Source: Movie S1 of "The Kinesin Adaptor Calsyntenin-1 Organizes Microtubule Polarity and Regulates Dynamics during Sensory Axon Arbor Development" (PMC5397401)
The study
The authors image microtubule growth in developing sensory (Rohon-Beard) neurons of living, anaesthetised zebrafish embryos (18 to 26 h post fertilization), in wild type and after loss of Calsyntenin-1, a kinesin adaptor. Each neuron has central axons in the spinal cord and a peripheral axon that branches in the skin.

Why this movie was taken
It is part of the basic description of wild-type neurons. It shows part of one peripheral axon arbor in a single greyscale panel. The signal is EB3-GFP, which binds the plus ends of microtubules while they polymerize; these can appear as bright puncta called comets. A label and arrow at the top of the opening frame point towards the cell body, which is out of view. Swept-field confocal stacks of 20 optical sections, 1 µm each, were taken every 4.4 s; one second of movie is one minute of real time. No clock is printed. Scale bar 10 µm.

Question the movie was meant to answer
How do growing microtubule ends behave in a developing peripheral arbor, and how are they oriented relative to the cell body?

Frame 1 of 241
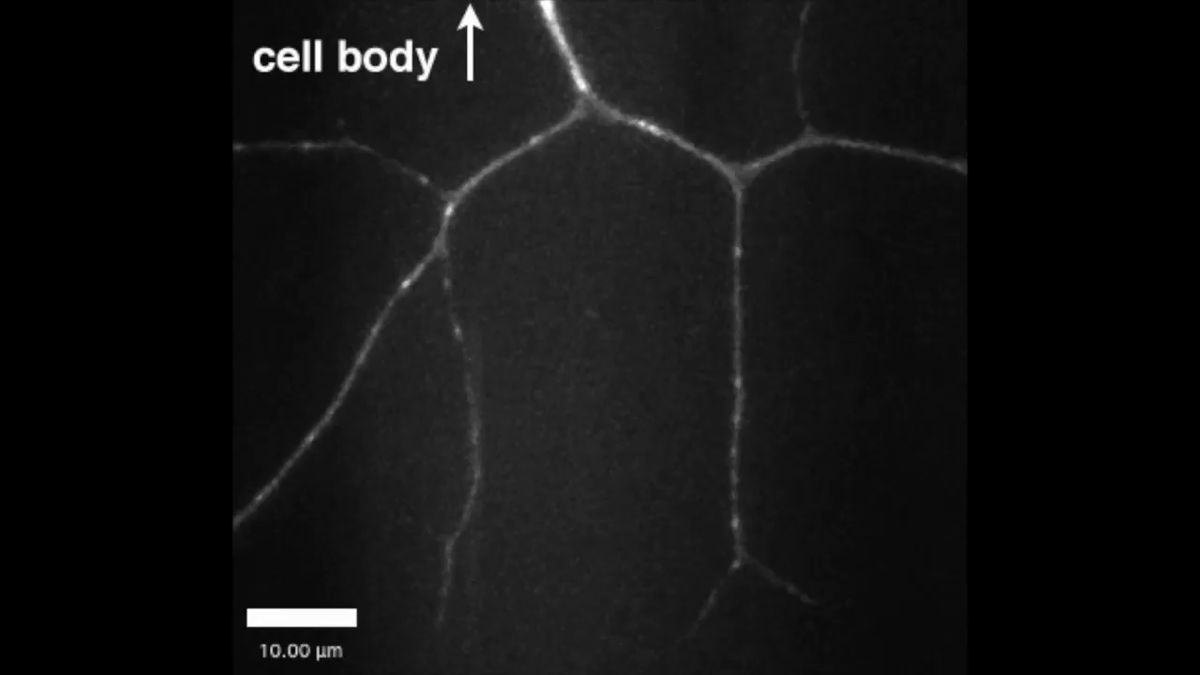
A Rohon-Beard sensory neuron is building the peripheral arbor that will detect touch in the skin. Its parent axon enters from the cell body side and divides into two daughter branches, which divide again into progressively thinner processes, some ending in faint forks that may be young tips. Microtubules run inside these processes as structural support and as tracks for kinesin and dynein. Their plus ends grow by adding GTP-tubulin, and EB3 binds the newly added, stabilised-cap region, falling off when growth stops. EB3-GFP puncta therefore mark ends that are polymerizing, while dimmer signal along the shaft is probably unbound or weakly lattice-bound protein. In other axons most plus ends point away from the cell body, so comets should travel outward; the movie tests whether that holds here, including through branch points and into fine branches.

At this moment the arbor is already well branched, and bright puncta are scattered along thick and thin processes alike, suggesting microtubules are growing at many sites at once. The parent axon is brightest, consistent with its larger volume and probably more microtubules. Several branch points widen into small triangular webs, where growing ends could enter either daughter. One frame cannot show the direction of growth, nor prove that every punctum is a comet.

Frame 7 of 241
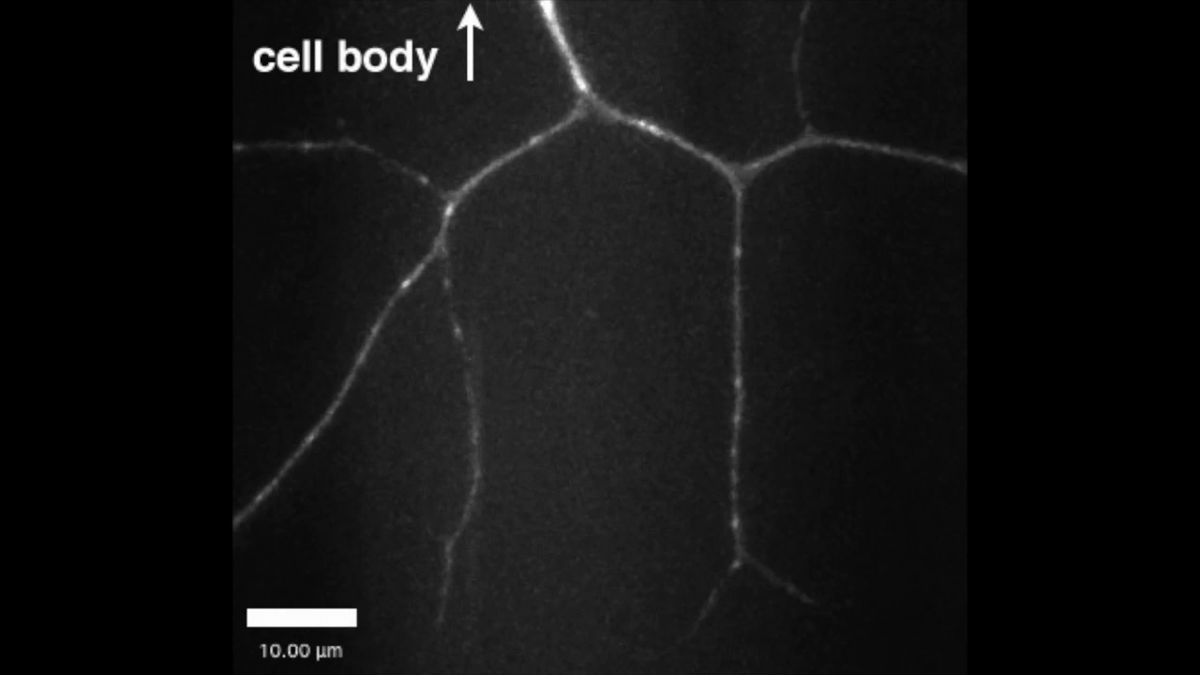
The arbor shows no detectable microtubule growth over this interval. Puncta in the parent axon, along both daughters and in the fine processes all keep their places, and the branch-point webs and distal forks are unchanged. This stillness is probably not biological. In cultured fly neurons, growing plus ends advance about 5 µm per minute (PMC9550224), so at that pace even one 4.4 s step would shift them by roughly a third of a micrometre. EB3 also turns over at growing ends within seconds, and a living axon would be unlikely to keep every punctum so constant.

The likeliest explanation is that the labelled opening image is held on screen, so little or no real time has passed. These frames therefore cannot separate growing plus ends from stationary EB3 accumulations, or be taken as evidence that the microtubules are paused. Their growth direction relative to the cell body is still untested.

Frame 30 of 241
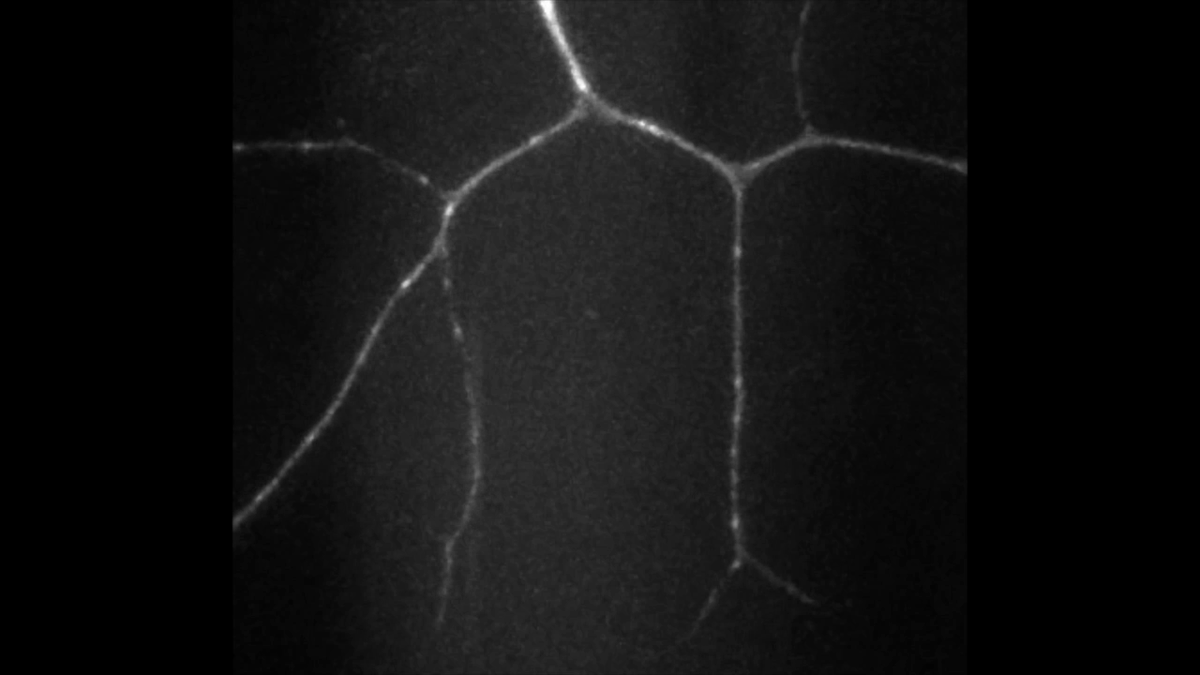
The microtubules still show no measurable growth. EB3-GFP puncta in the daughter branches, the long distal process and the thin process with the faint fork all keep their earlier positions, and the branch-point webs and fine tips are unchanged. The arbor and the background brighten slightly together as the label disappears, which fits a change in display rather than neurons recruiting more EB3 to growing ends.

The match holds even for faint puncta, so this is probably the same opening time point shown without its label, which strengthens the earlier reading of a held image. If minutes had passed, EB3 turnover and plus-end growth should have rearranged at least some comets; a pause in every microtubule of the arbor at once is much less likely. Which puncta are growing ends, and whether they run away from the cell body, therefore remains open.

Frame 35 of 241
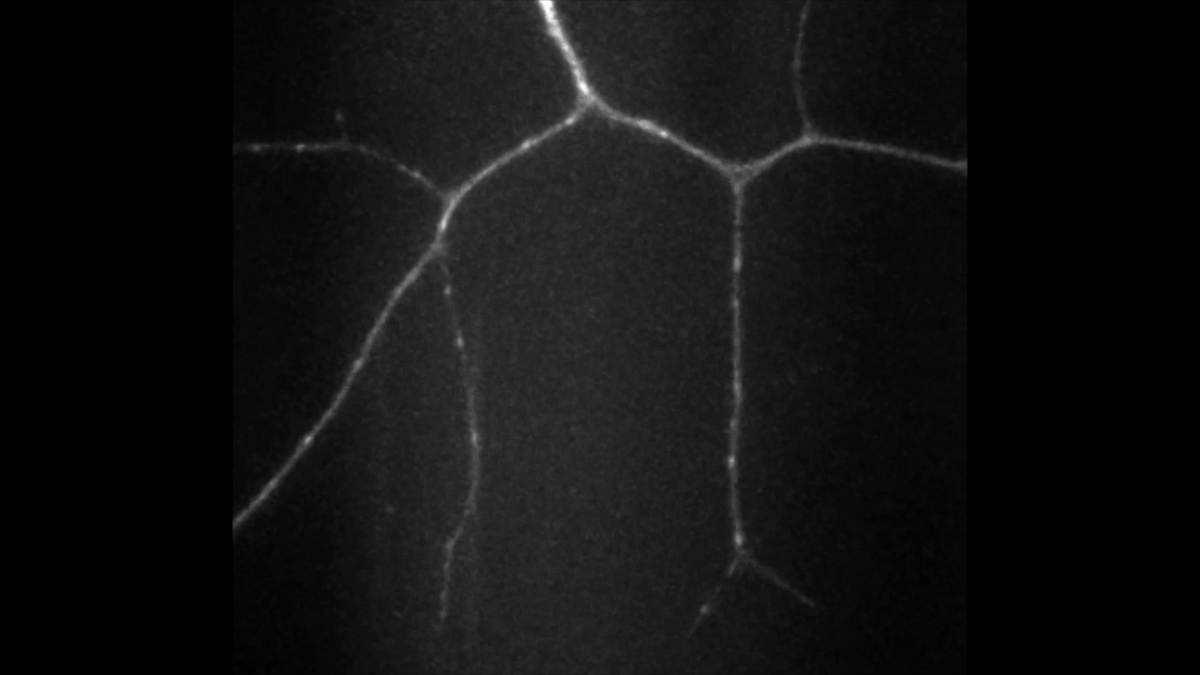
Microtubules are now visibly polymerizing, and the ends that can be followed grow away from the cell body, which suggests plus-end-out orientation here. In the thin process below the second branch point, two EB3-GFP puncta advance distally in small, successive steps. Others do the same along both main daughters, in the side branch leaving that branch point, and down the long straight process. Because neighbouring processes carry puncta in different directions, each outward along its own axis, tissue drift cannot explain the movement.

A bright punctum just past the second branch point nears the next fork, so its route is still undecided. Another in the continuing process dims as it advances; since it is still moving, a change of focus or fewer overlapping ends explains this at least as well as growth about to stop. A punctum also brightens in one fine terminal fork, suggesting growth reaches near the tips. I see no clear inward comet, but the interval is short. The movement confirms that the earlier stillness was a held image.

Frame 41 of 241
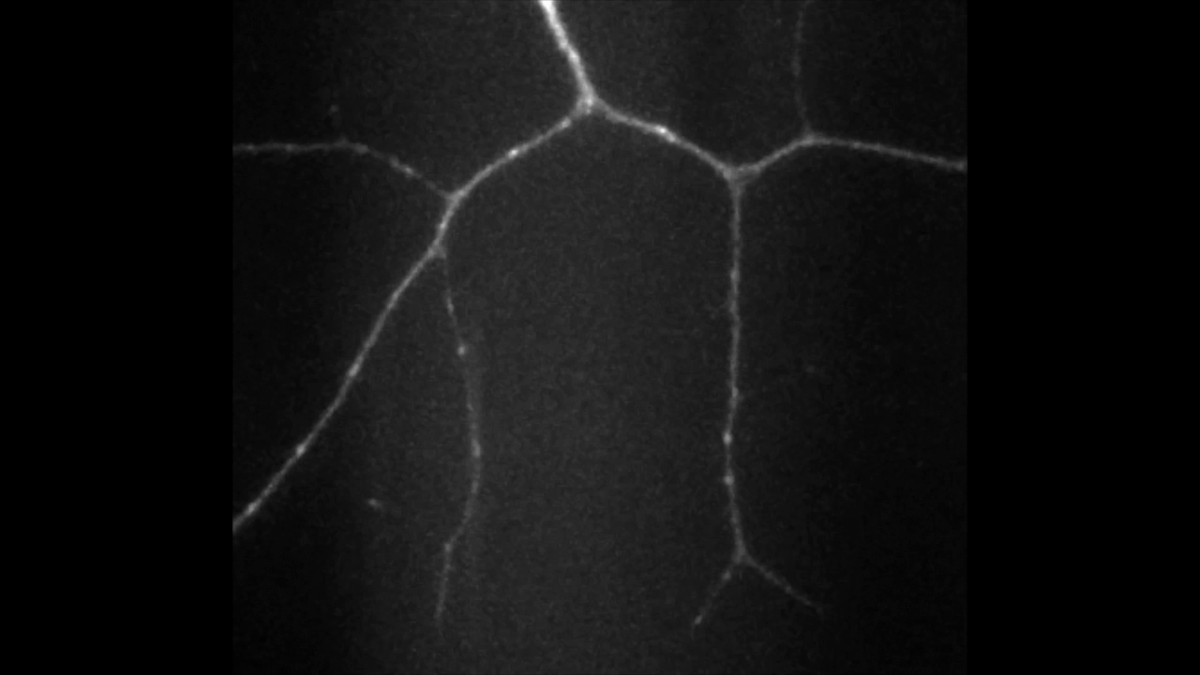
Microtubules keep growing away from the cell body, and growth now reaches a branch tip. In one arm of the distal fork, the EB3-GFP punctum seen earlier advances step by step to the visible end of the process. This supports the idea that polymerization continues to near the growth cone, where plus ends could help sustain extension and deliver cargo; the tip itself does not clearly advance.

Comets also progress steadily outward in both main daughters, the thin process and the long processes, at fairly even pace. Another reaches the distal fork and dims there, so its choice of arm cannot be read. The bright punctum past the second branch point hardly moves and fades, so my description of it nearing the next fork was premature; growth may have stopped, or several ends may overlap there.

An elongated punctum outside the visible arbor brightens and moves between the two processes. It is possibly a comet in a neurite too dim to see, so I would not assign its polarity. I still see no clear inward comet.

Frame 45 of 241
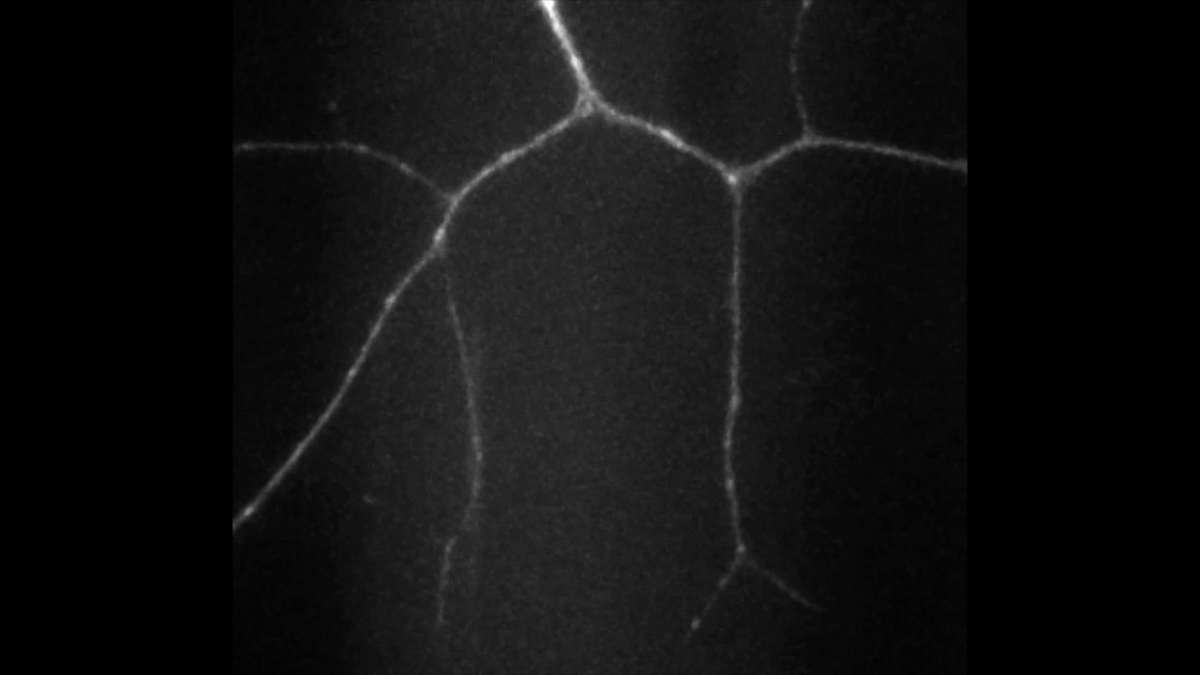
EB3-GFP comets in the thin process nearly all dim together, leaving an almost even shaft, while growth stays visible in the thicker branches. Independent microtubules would be unlikely to stop in the same few seconds, so this fine process has probably slipped partly out of focus; stalling of some ends is possible but not shown. In the arm of the distal fork, the trailing comet also dims before reaching the tip, where the leading punctum persists and creeps slightly outward.

Meanwhile, a bright punctum forms at the second branch point of the opposite daughter and edges into its web, still short of choosing a branch. Just above the thin process's origin, the punctum that had stalled moves on distally, so a paused end may have resumed growth there. Another advances outward in the thick process beyond it. Movement that can be followed remains away from the cell body. The punctum outside the arbor fades and becomes curved, so its identity as a comet is less certain.

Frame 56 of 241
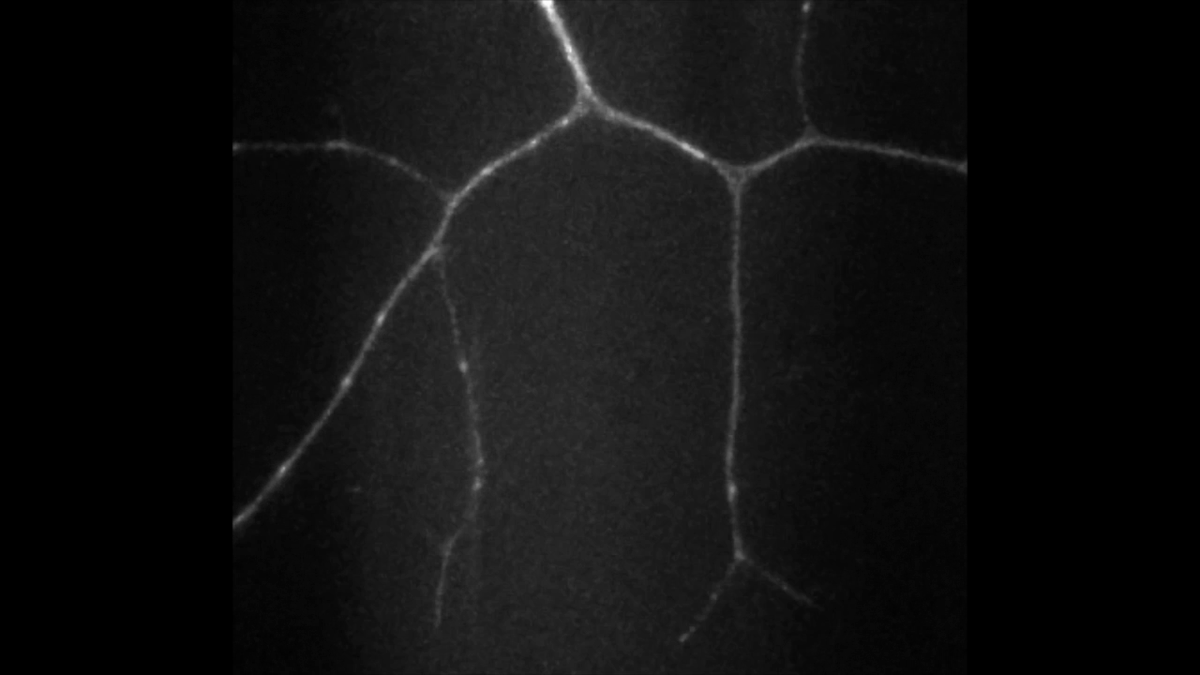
Microtubule growth is visible again in the thin process, and the puncta return ahead of where they had dimmed, along the same paths. The same ends therefore probably kept growing while the process was poorly focused, rather than dying and being replaced. One EB3-GFP punctum advances about 1 µm along the upper stretch, and two more run in file further down.

At the opposite daughter's second branch point, the bright punctum crosses the web to the mouth of the long straight process, then fades there. The microtubule seems headed into that branch, but stopped or lost focus before clearly entering. The punctum above the thin process's origin likewise advances to that junction and dims. Fresh puncta brighten in this daughter near the first branch, so growth continues upstream.

In the distal fork, both comets in the arm advance and the leader reaches its visible end, although I cannot show that the tip itself extends. Nearly all trackable comets run outward. In the fine branch beyond the outward side branch, a bright punctum at the edge of view shifts slightly back toward the arbor, too briefly to call inward growth. The isolated punctum keeps moving away from the thin process.

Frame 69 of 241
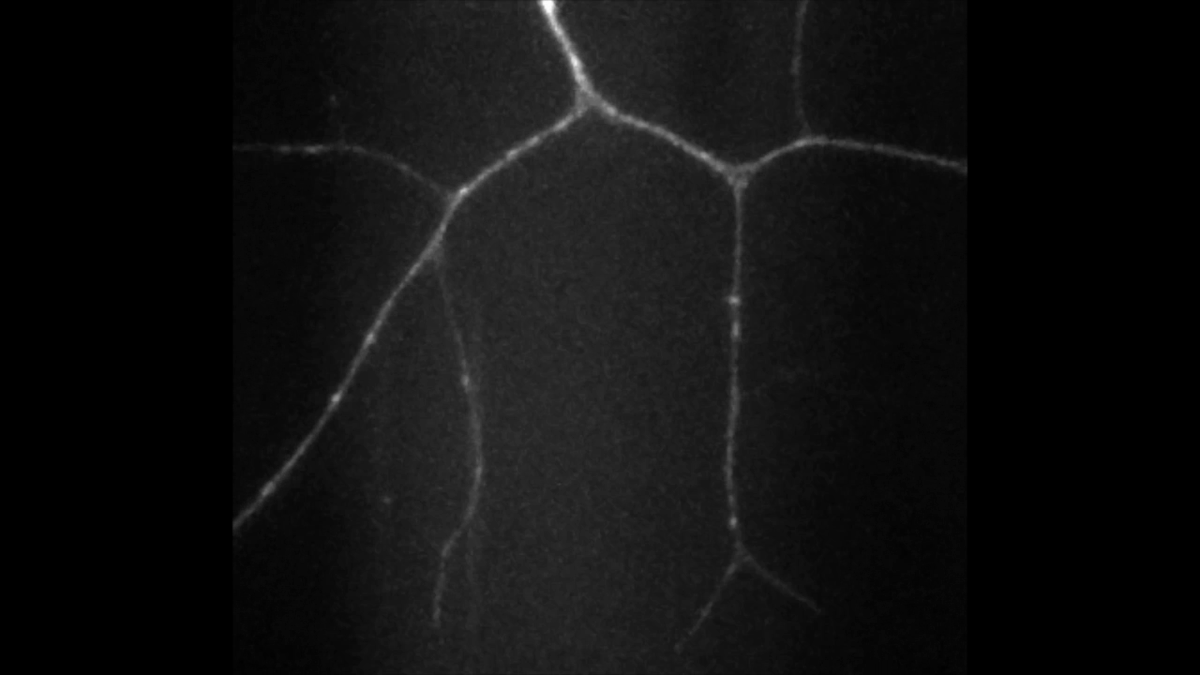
Two microtubule ends set off in turn from nearly the same place partway along the long straight process. One EB3-GFP comet leaves its upper third, where an earlier comet had faded, and runs a few micrometres distally; then a bright spot appears near its starting point. This may be a site where paused or severed microtubules are rescued, or where new ones are assembled, but EB3 cannot distinguish them. Further down, another comet nears the distal fork but has not entered either arm.

Three puncta along the thick process advance outward by similar amounts, and one in the side branch opposite also runs distally, supporting plus-end-out polarity in several branches. At the first branch point, a punctum appears just inside the daughter leading to the straight process, probably a plus end that grew in from the parent axon. Another stalls or dims on reaching that daughter's second web.

The thin process's upper punctum keeps roughly the thick-process pace, although it dims for a few time points when the whole process looks blurred. In the fine branch beyond the outward side branch, a bright punctum again shifts slightly inward at the edge of view; it is the only hint of inward growth, and too short to be sure of.

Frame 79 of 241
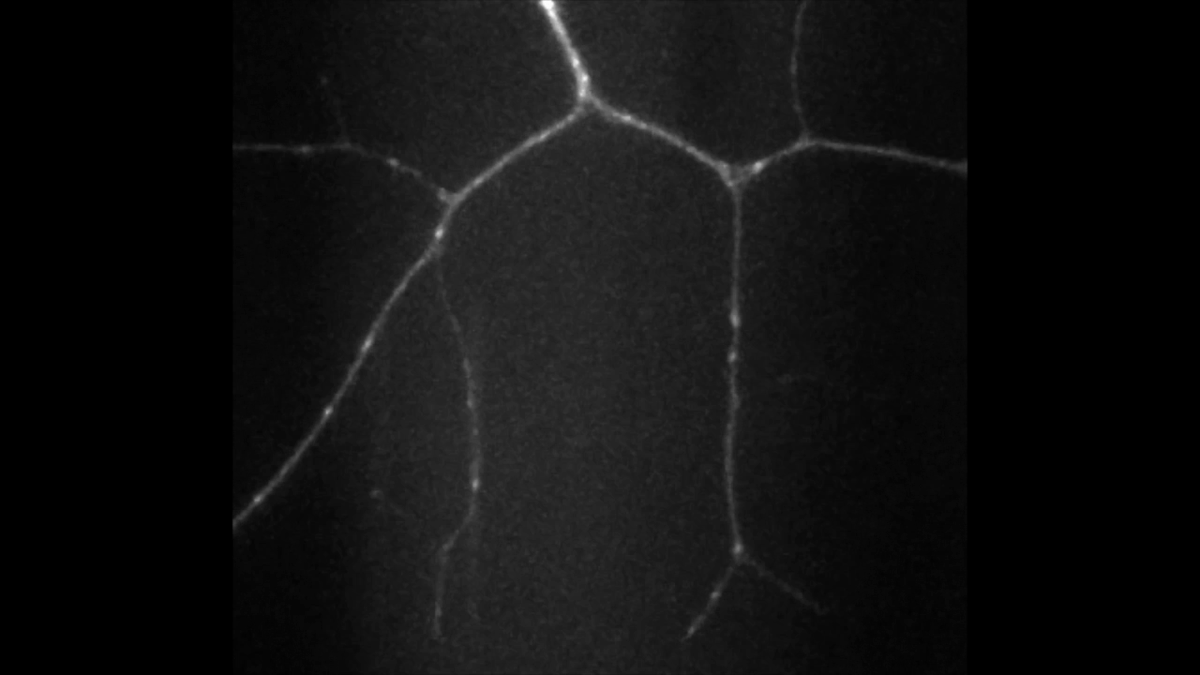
Plus ends are growing through junctions, supplying several branches at once. Beyond the second web of the daughter leading to the straight process, an EB3-GFP punctum emerges and advances into the outward side branch, so that web gives rise to growth in more than one branch. In the straight process both ends that started in its upper third now run distally one behind the other, which fits ordinary growing plus ends rather than a fixed swelling. Growth also enters one arm of the distal fork, with puncta reaching near its tip, while another lingers at the fork itself.

Thin-process and thick-process comets advance by similar amounts, roughly 1 to 1.5 µm over this interval, so the fine calibre does not obviously slow growth. The thin process's upper punctum dims while still moving.

The isolated punctum now trails a faint line back toward the thin process and moves away from it, suggesting a comet in a very fine branch, though a connection is not certain. No inward comet is clear.

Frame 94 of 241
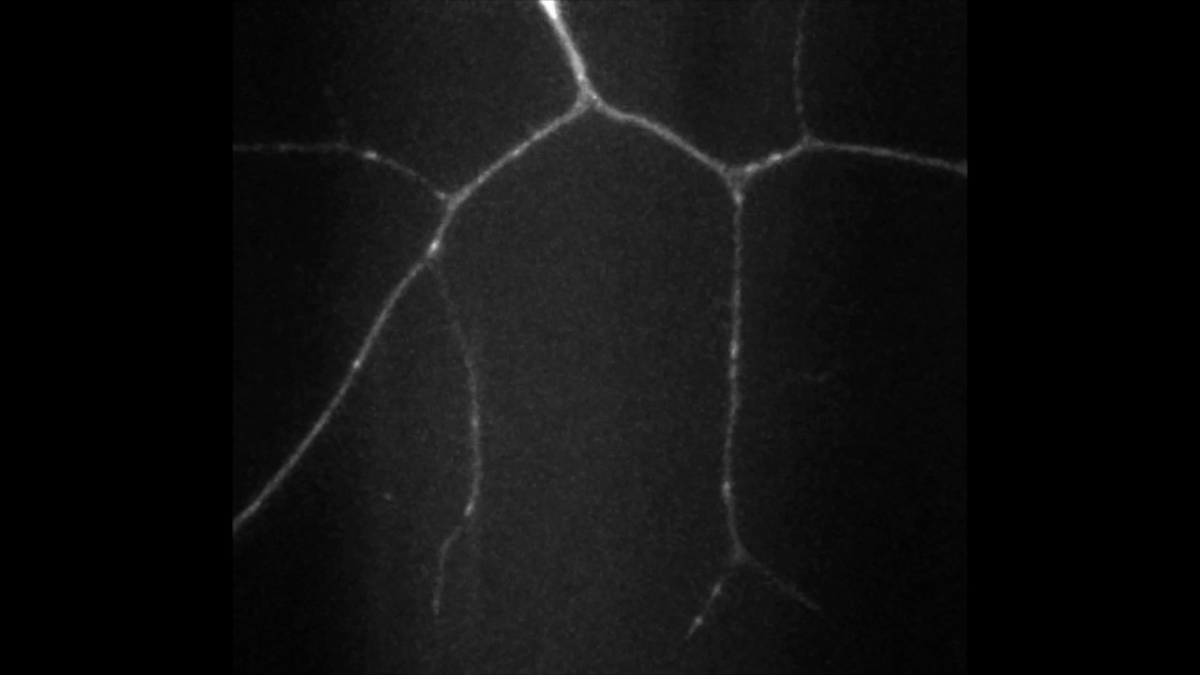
A microtubule end now grows toward the cell body, the first clear exception to the outward pattern. In the lower part of the straight process, an EB3-GFP punctum appears short of the distal fork and moves steadily up the shaft by nearly 2 µm. It shows that at least one microtubule here lies minus-end-out, or has turned back on itself.

Other ends still run outward. In the outward side branch, the earlier comet dims and then shows again farther along, with a second leaving the web behind it. Another edges into the mouth of the straight process, so this web keeps delivering growing ends to both branches. The two ends further down the straight process also advance, the lower one much fainter. Thin-process puncta and one in the opposite side branch move distally. Thick-process comets also advance, some almost too dim to see.

The isolated punctum disappears, then a new one appears closer to the thin process and moves off in the same direction as before. Two such runs favour successive comets in a very fine branch over a retracting tip.

